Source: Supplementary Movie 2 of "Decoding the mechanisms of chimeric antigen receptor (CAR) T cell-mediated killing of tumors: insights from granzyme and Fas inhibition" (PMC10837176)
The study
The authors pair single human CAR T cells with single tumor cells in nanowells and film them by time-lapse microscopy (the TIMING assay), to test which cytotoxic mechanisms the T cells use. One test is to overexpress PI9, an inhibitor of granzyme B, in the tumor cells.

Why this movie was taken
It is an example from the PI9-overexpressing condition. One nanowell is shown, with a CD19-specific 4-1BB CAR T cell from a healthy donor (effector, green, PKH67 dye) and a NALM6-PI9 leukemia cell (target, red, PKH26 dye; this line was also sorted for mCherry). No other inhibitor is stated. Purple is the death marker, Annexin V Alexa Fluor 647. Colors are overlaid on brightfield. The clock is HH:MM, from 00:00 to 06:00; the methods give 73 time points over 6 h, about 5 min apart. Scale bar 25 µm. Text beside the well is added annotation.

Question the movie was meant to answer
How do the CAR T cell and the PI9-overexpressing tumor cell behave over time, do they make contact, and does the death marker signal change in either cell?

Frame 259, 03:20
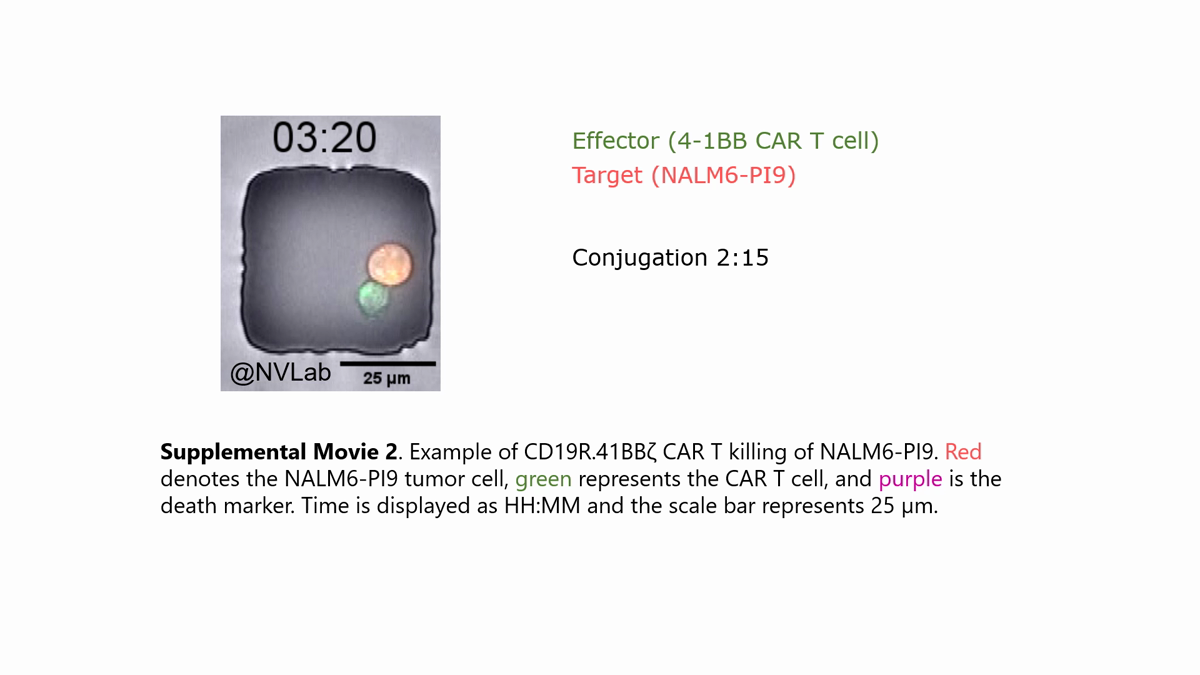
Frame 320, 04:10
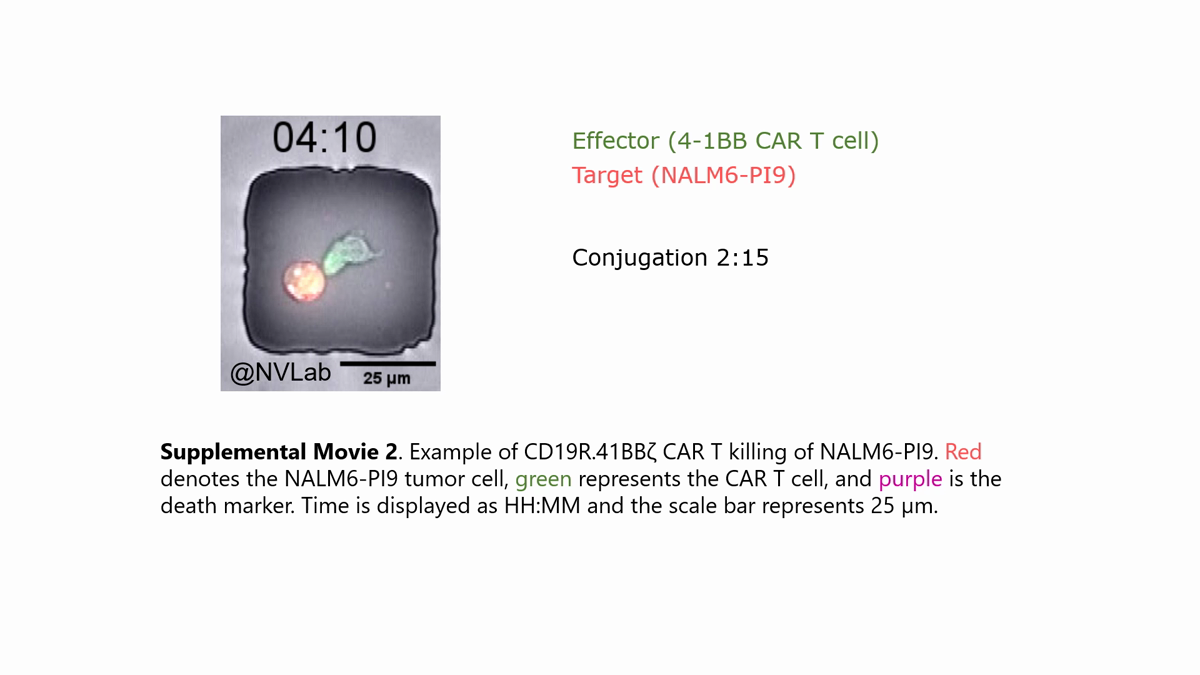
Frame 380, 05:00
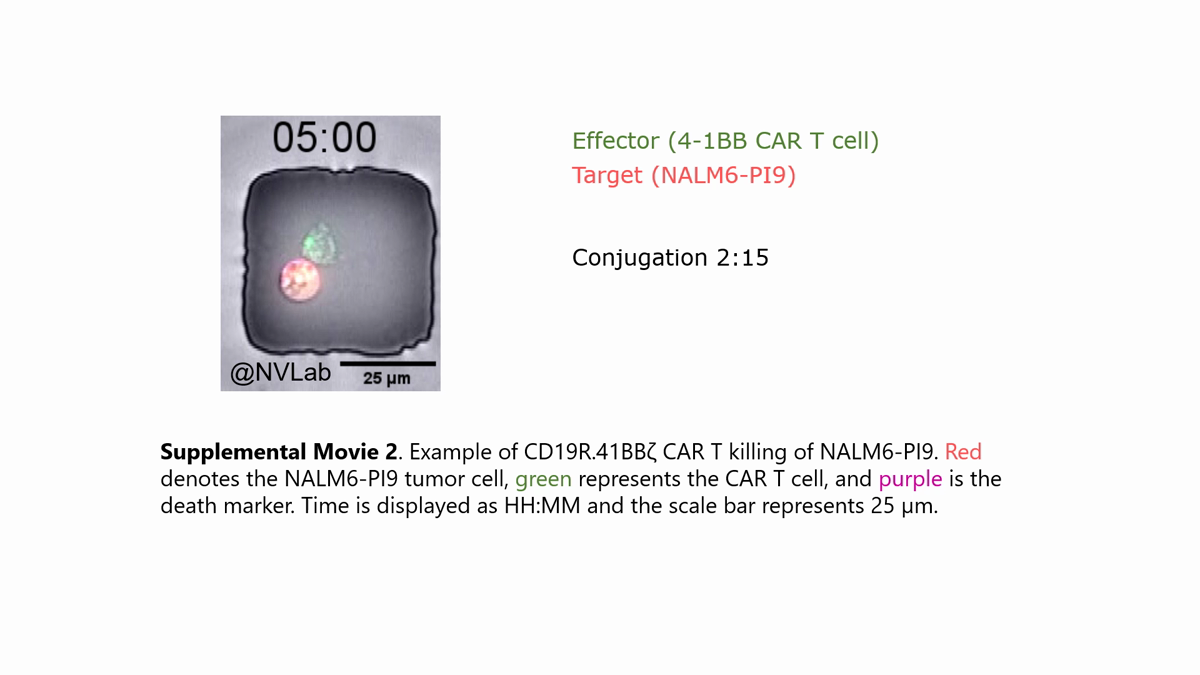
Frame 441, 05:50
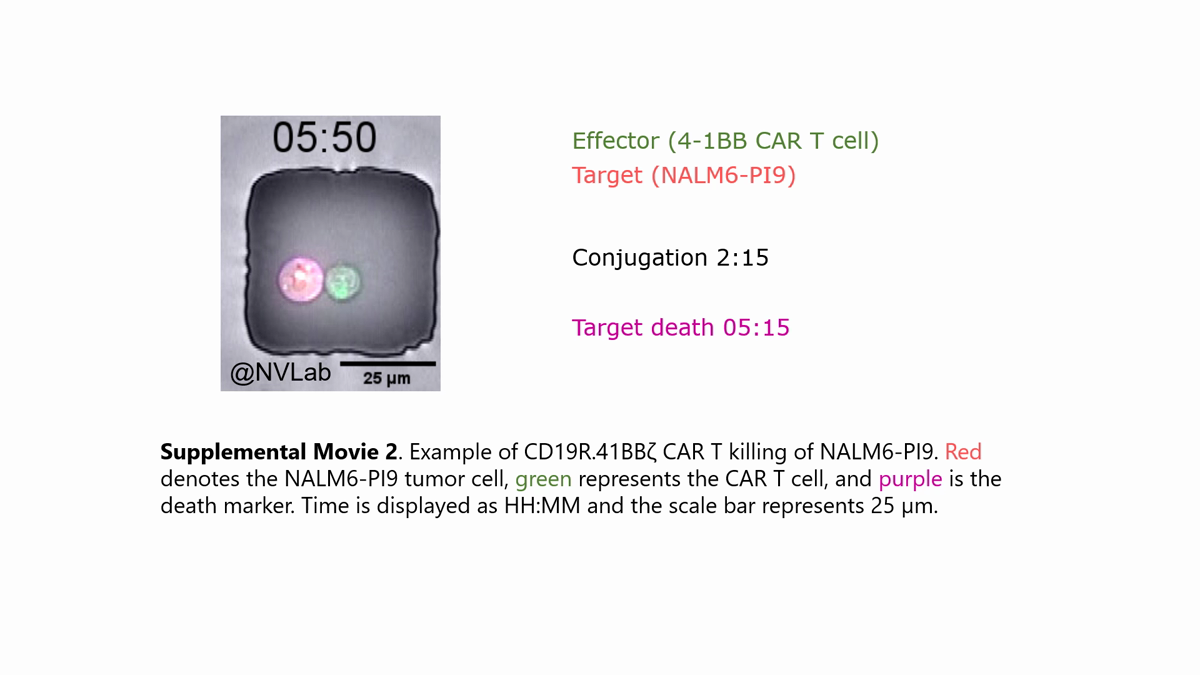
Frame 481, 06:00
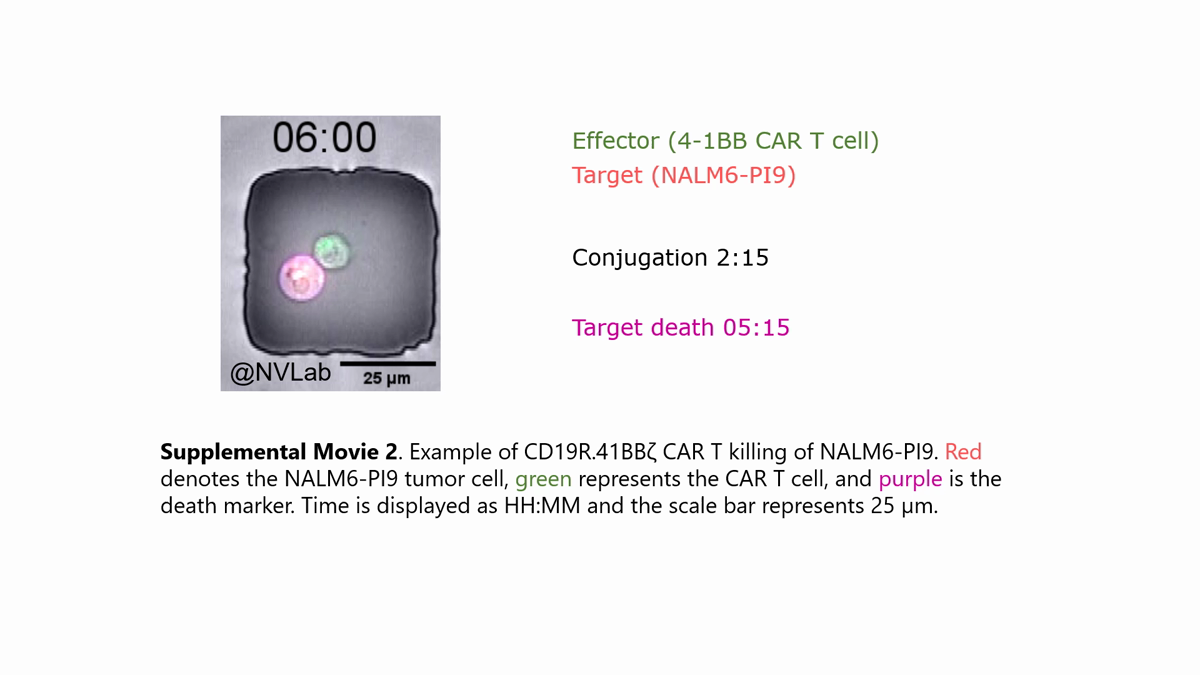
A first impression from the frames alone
Brief blebbing that resolves into a round, smaller cell well before strong Annexin V. Seen: the target is rough at 03:45 and carries blisters on the side away from the T cell at 03:50-03:55. By 04:00-04:05 it is round, smaller and granular. Annexin V is only a weak tint from about 04:20, and death is annotated at 05:15. Known: apoptotic blebbing follows caspase cleavage of ROCK1, and perforin pores can also cause calcium-driven blebbing and membrane repair. Inference: a bout of about ten minutes that fully resolves could be early apoptosis. It could instead be a perforin hit that the cell repaired, followed by slower PI9-tolerant death through Fas, another granzyme or accumulated hits. This one-step versus two-step question matters for the study, and an Annexin V threshold would miss the first event.

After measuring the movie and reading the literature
Brief blebbing, then steadily rising death signal
In this one PI9 leukemia cell, bubbling that lasted about ten minutes ended in a round but still granular cell whose death-marker signal was clearly present 10-15 minutes later and kept climbing, and the one unmodified leukemia cell filmed went through the same order of events faster.

Untested first: the movies carry no caspase, calcium or pore reporter, no raw Annexin V and no unattacked target. What follows rests on one PI9-NALM6 cell, one parental NALM6 cell and two SkOV3 cells; mechanism is inferred.

The blebbing is real. After about 90 minutes of contact the target roughens at 03:45, carries blisters on its free side at 03:50 and 03:55, and is smooth at 04:00. Outline irregularity peaks at 9.8% and falls to 2.5%, although squeezing alone gave 6.0-6.5% earlier. The shrinkage is slight: about 12.3 um before and 11.9 um after.

Did the cell recover? Its outline did; its interior stayed lumpy, though texture had also been high once before. The rim's blue-minus-green signal leaves its baseline of -16.6 +/- 1.2 around 03:40-03:50 and never returns, reaching -5.5 at 04:05 and +6 at the 05:15 death call. Red-minus-green, which separates magenta from diluted orange dye, does not rise during the blebs; it does from 04:05-04:10, then partly drifts back before rising again. So purple is supported 10-15 minutes after the last bleb frame, not during the blebs. A broken-line fit puts onset at 03:23, before them. I therefore do not claim that blebbing starts the signal, only that no signal-free recovery followed it.

In Movie 1 the parental cell deforms, blebs at 03:05-03:15, is round at 03:20 and is called dead at 03:35; its T cell had left by 02:55. SkOV3 cells in Movies 3 and 4 bleb for over an hour and end as smooth Annexin V-positive spheres. Thus 4 of 4 targets bleb and then round with Annexin V, but only the 2 NALM6 cells do so briefly. In Movie 4 purple became obvious only about 90 minutes after blebbing, so the lag varies. Both PI9 examples have the longer bleb-to-death interval; with one cell per condition that is a lead, nothing more.

The source paper does not discuss blebs where I read it; Fig. 3F shows a round-irregular-round target during a granzyme B reporter event. The nearest opened paper, PMC10563152, already reports in this assay that Annexin V is late relative to morphology. PMC8410835 documents repairable perforin damage in melanoma but calls B lymphoma hits binary. The images inside the supplementary file could not be viewed.

Conclusion: ordinary one-program apoptosis about 75%; repaired hit then separate death about 12%; one lethal perforin hit about 10%; artefact about 3%.

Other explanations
1. Perforin hit repaired, then separate slower death: about 12%. For: outline smooths fully; no magenta is proven during the blebs; T cell stays attached or adjacent and could hit again; long lag. Against: no return to baseline after 04:05 and lumpy interior; no visible second event before 05:15; same order in Movie 1 with the T cell detached; the nearest paper describes B lymphoma hits as binary. Test needed: pore/calcium plus caspase reporter; cannot be run here.
2. One lethal perforin hit causes the blebs and early weak phosphatidylserine exposure, no true recovery: about 10%. Perforin alone exposes weak Annexin V within 5-15 min in Jurkat (PMC3171411). Against: a slow rise rather than a step, and in Movie 1 blebbing came after the T cell left. Not separable from the best reading without a reporter.
3. Squeezing, focus or compression: about 3%. Squeezing does raise outline irregularity at 03:10-03:30, but discrete blisters on the free side are not explained.
Granzyme A, residual granzyme B and Fas cannot be told apart.

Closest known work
Nearest opened: PMC10563152 (passages): same TIMING assay, 5 min/frame; Annexin V is an inconsistent and late indicator, missing 70% of apoptosis events detected by apoptotic bodies. Same: morphology shows death before or without Annexin V. Differs: melanoma/TIL, released apoptotic bodies, no resolving bleb phase, no PI9.
PMC8410835 (passages): reversible perforin-dependent sublethal damage by CTL with reporters in melanoma; describes B lymphoma killing as binary. Same idea as the two-step rival; no bleb timing seen in the passages.
PMC3171411 (passages): perforin alone exposes weak Annexin V; purified protein on Jurkat.
Abstracts only: PMC2363987 (blebbing, then late shrunken stage without blebs), PMC8087448 (ROCK1 cleavage and blebbing), PMC10329692 (neuronal cells recovering from blebbing).
Left as new: only the unscored timing in one PI9-NALM6 cell, which is an example rather than a finding.

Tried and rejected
First segmentation (R-G > 25) lost parts of the target at contact; replaced. Automatic masks in Movie 1 swelled with the halo; replaced by a tracked fixed disc. High-frequency rim texture failed its positive control (16-17 at the blebs, 18 pre-contact). Broken-line onset (03:23) precedes the blebs and was not adopted because the rise is curved, but it counts against the claim that blebbing starts the signal. My earlier wording that blebbing "begins" death, and that the signal rises from the blebs on, is withdrawn as too strong. PI9 as a requirement for the sequence was rejected on one parental cell. Passages opened in PMC5814191 and PMC6881447 gave nothing on blebbing.

